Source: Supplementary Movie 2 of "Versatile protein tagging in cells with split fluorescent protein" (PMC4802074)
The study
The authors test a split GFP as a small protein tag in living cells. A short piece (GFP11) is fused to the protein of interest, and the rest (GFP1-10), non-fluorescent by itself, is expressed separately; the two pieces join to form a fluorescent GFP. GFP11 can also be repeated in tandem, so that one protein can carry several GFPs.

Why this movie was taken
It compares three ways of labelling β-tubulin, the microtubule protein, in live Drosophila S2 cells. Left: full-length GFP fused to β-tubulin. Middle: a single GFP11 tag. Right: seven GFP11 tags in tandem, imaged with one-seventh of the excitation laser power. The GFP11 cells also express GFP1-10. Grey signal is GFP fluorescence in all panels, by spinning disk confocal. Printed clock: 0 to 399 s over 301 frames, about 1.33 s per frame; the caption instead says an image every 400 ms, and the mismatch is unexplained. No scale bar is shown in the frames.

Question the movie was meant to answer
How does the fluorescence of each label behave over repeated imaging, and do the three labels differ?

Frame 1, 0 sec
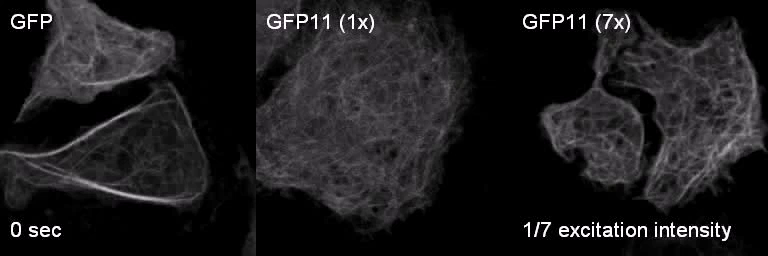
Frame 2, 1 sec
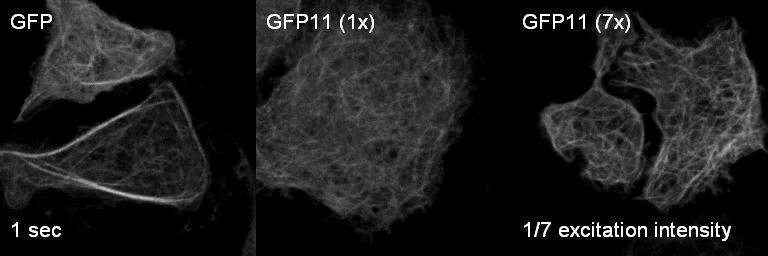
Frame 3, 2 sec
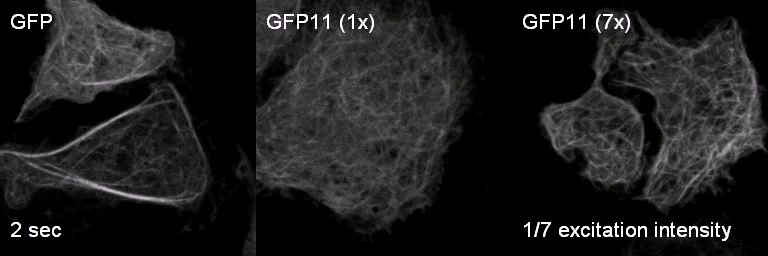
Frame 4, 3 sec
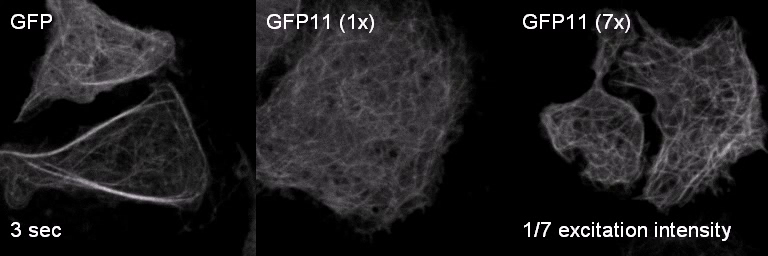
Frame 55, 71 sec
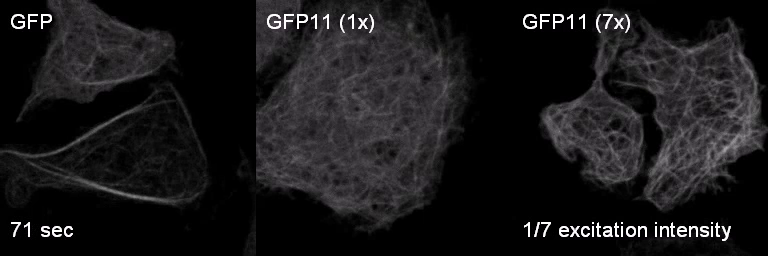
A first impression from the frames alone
Microtubules in the full-length GFP cells barely rearrange, while both split-label networks reorganize. Seen: over the first 71 s, when full-length GFP is still bright enough to follow, the strands, junctions and bundles of both full-length GFP cells stay nearly in place. Filaments in the 7x cells form new crossings and gaps, and the 1x meshwork changes. The kymograph through one full-length GFP cell shows bands that fade almost without moving. Inference: full-length GFP or its expression level may stabilize or crosslink microtubules, light damage may suppress motor sliding, or these two cells may simply be in a bundled, quiet state. Light alone is a weak explanation if 1x received the same dose. If the tag is the cause, the label perturbs the dynamics it reports, a cost beyond bleaching.

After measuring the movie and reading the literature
Two full-length-GFP cells in this movie hardly move
In one movie comparing microtubule labels, both main cells carrying full-length GFP barely rearrange for over a minute, outlines included, while the cells carrying the split label keep changing; the cause is untested and may be the state of those two cells and not the label.

What cannot be tested comes first: this movie has no viability, EB1 or expression marker, and one field per label, so the cause of the difference is untested.

What is seen is firm but small in number. In 2 of 2 main full-length-GFP cells, the microtubule pattern hardly changes over 64 s; in 3 of 3 main split-label cells (one 1x, two 7x) it does. Texture correlations at 64 s are 0.94 and 0.89 against 0.73, 0.56 and 0.60. Mean patch shifts over 32 s are 0.01-0.05 px against 0.67-1.21 px. Colour overlays agree. Dimming the split panels along the GFP fading curves and re-encoding them leaves their motion plain, in interiors and at edges. Drift is below 0.4 px.

The stillness extends beyond microtubules. Both GFP outlines correlate at 0.95 after 64 s, while split outlines fall to 0.73-0.82. Three thick bundles keep position within about 0.8 px.

It is not shown to be total. A simulated motionless upper cell with matched compression stays at 0.975, whereas the real cell falls to 0.944. A bulb beside the lower cell, and a very dim cell at the right edge, change more (0.83 and 0.85), although coarser compression of a still image gives similar values, and the bulb's interior looks altered. These results speak against a fixed or fully dead sample, so I lowered that reading.

Most likely, in my inference, the two cells were arrested or unhealthy before recording (about 0.45), or simply quiet, bundled living cells (about 0.35). A tag effect remains possible (about 0.12). It is weakened because the 7x cells, whose tubulin can carry seven GFPs, move most, and because GFP-alpha-tubulin supports dynamics in S2 spindles and LLCPK cells. It is supported in kind by N-terminal GFP on a worm beta-tubulin being harmful, the nearest paper I opened. Light damage building up during the movie is unlikely, because stillness is present in the first 16 s, and split cells slow over time at one-seventh power too.

The source paper shows these cells at start and end in Fig. 4c and plots bleaching in Fig. 4d; it does not discuss their motion in the passages I read. What is new is only a description of two cells. The caution is modest: this panel alone should not be used to compare microtubule dynamics between labels. The five-cell bleaching average may include other cells that we cannot see.

Deciding test: many expression-matched cells per label with a second-colour EB1 marker and a viability dye, at two laser powers, from the first exposure.

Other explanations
(a) Ordinary variation: healthy but quiet, bundled cells. For: n is two neighbouring cells in one field; the lower one is dominated by thick peripheral bundles; split cells also differ (1x slower than 7x); residual motion is likely. Against: the upper cell has a mesh yet is equally still. About 0.35.
(b) Full-length GFP on beta-tubulin, or its expression level, stabilises or crosslinks microtubules. For: N-terminal GFP::TBB-2 impairs function in C. elegans (PMC11361732). Against: EGFP-alpha-tubulin shows normal dynamic instability in LLCPK cells (PMC3610906); GFP-alpha-tubulin S2 cells show spindle flux and turnover (PMC3080273); neither tests beta-tubulin in interphase S2 cells. Complemented 1x and 7x tags also carry whole GFPs, and the 7x cells, with up to seven (and mCherry, by the Methods note), move most. Expression levels are not measurable here. About 0.12.
(c) Light damage accumulating during the movie. Against: stillness is present in the first 16-s interval; 1x, apparently at the same power, keeps moving; split cells slow with time at one-seventh power as well (64-s correlation 1x 0.73 to 0.82, 7x 0.56-0.60 to about 0.7). For: blue light can reduce motility (PMC8718804). About 0.05.
(d) Display, codec or fading artefact: tested for interiors and edges and rejected as the cause of the contrast. About 0.03.

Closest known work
Nearest: PMC11361732 (opened). Same: full-length versus split GFP on beta-tubulin, with N-terminal full-length GFP harmful and internal GFP11 harmless. Differs: endogenous knock-in at an internal loop in worm embryos; the harm is spindle failure and lethality. Left as new: only the description that two S2 interphase cells with full-length GFP::beta-tubulin are nearly still beside moving split-label cells; no cause.
PMC3610906 (opened): EGFP-alpha-tubulin dynamics similar to an antibody-based label in LLCPK cells; argues against a general GFP effect.
PMC3080273 (opened): GFP-alpha-tubulin S2 spindles show flux and turnover; mitosis, alpha-tubulin.
PMC4739764 and PMC7021487 (opened): kinesin-1 microtubule sliding in S2 cells and its Trc/Pavarotti brake; a likely source of motion in the split cells and a way living cells can be quieter.
PMC8718804 (opened): blue light alters PC3 cell motility.

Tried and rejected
Rejected as the cause of the contrast: fading or dimness, codec, drift, coarse static structure. Withdrawn from my earlier draft: the statement that the GFP cells cannot be told from a still image; a better-matched simulation showed a small excess of change in the upper cell. Apparent 1-3 px bundle drift by centroid is haze fading; peaks stay put. Not used: a patch registration that failed with an error, and the edge gain/loss count of a check, confounded by display clipping. Displacements of the dim right-edge GFP cell are unreliable because the signal is 2-6 grey levels.

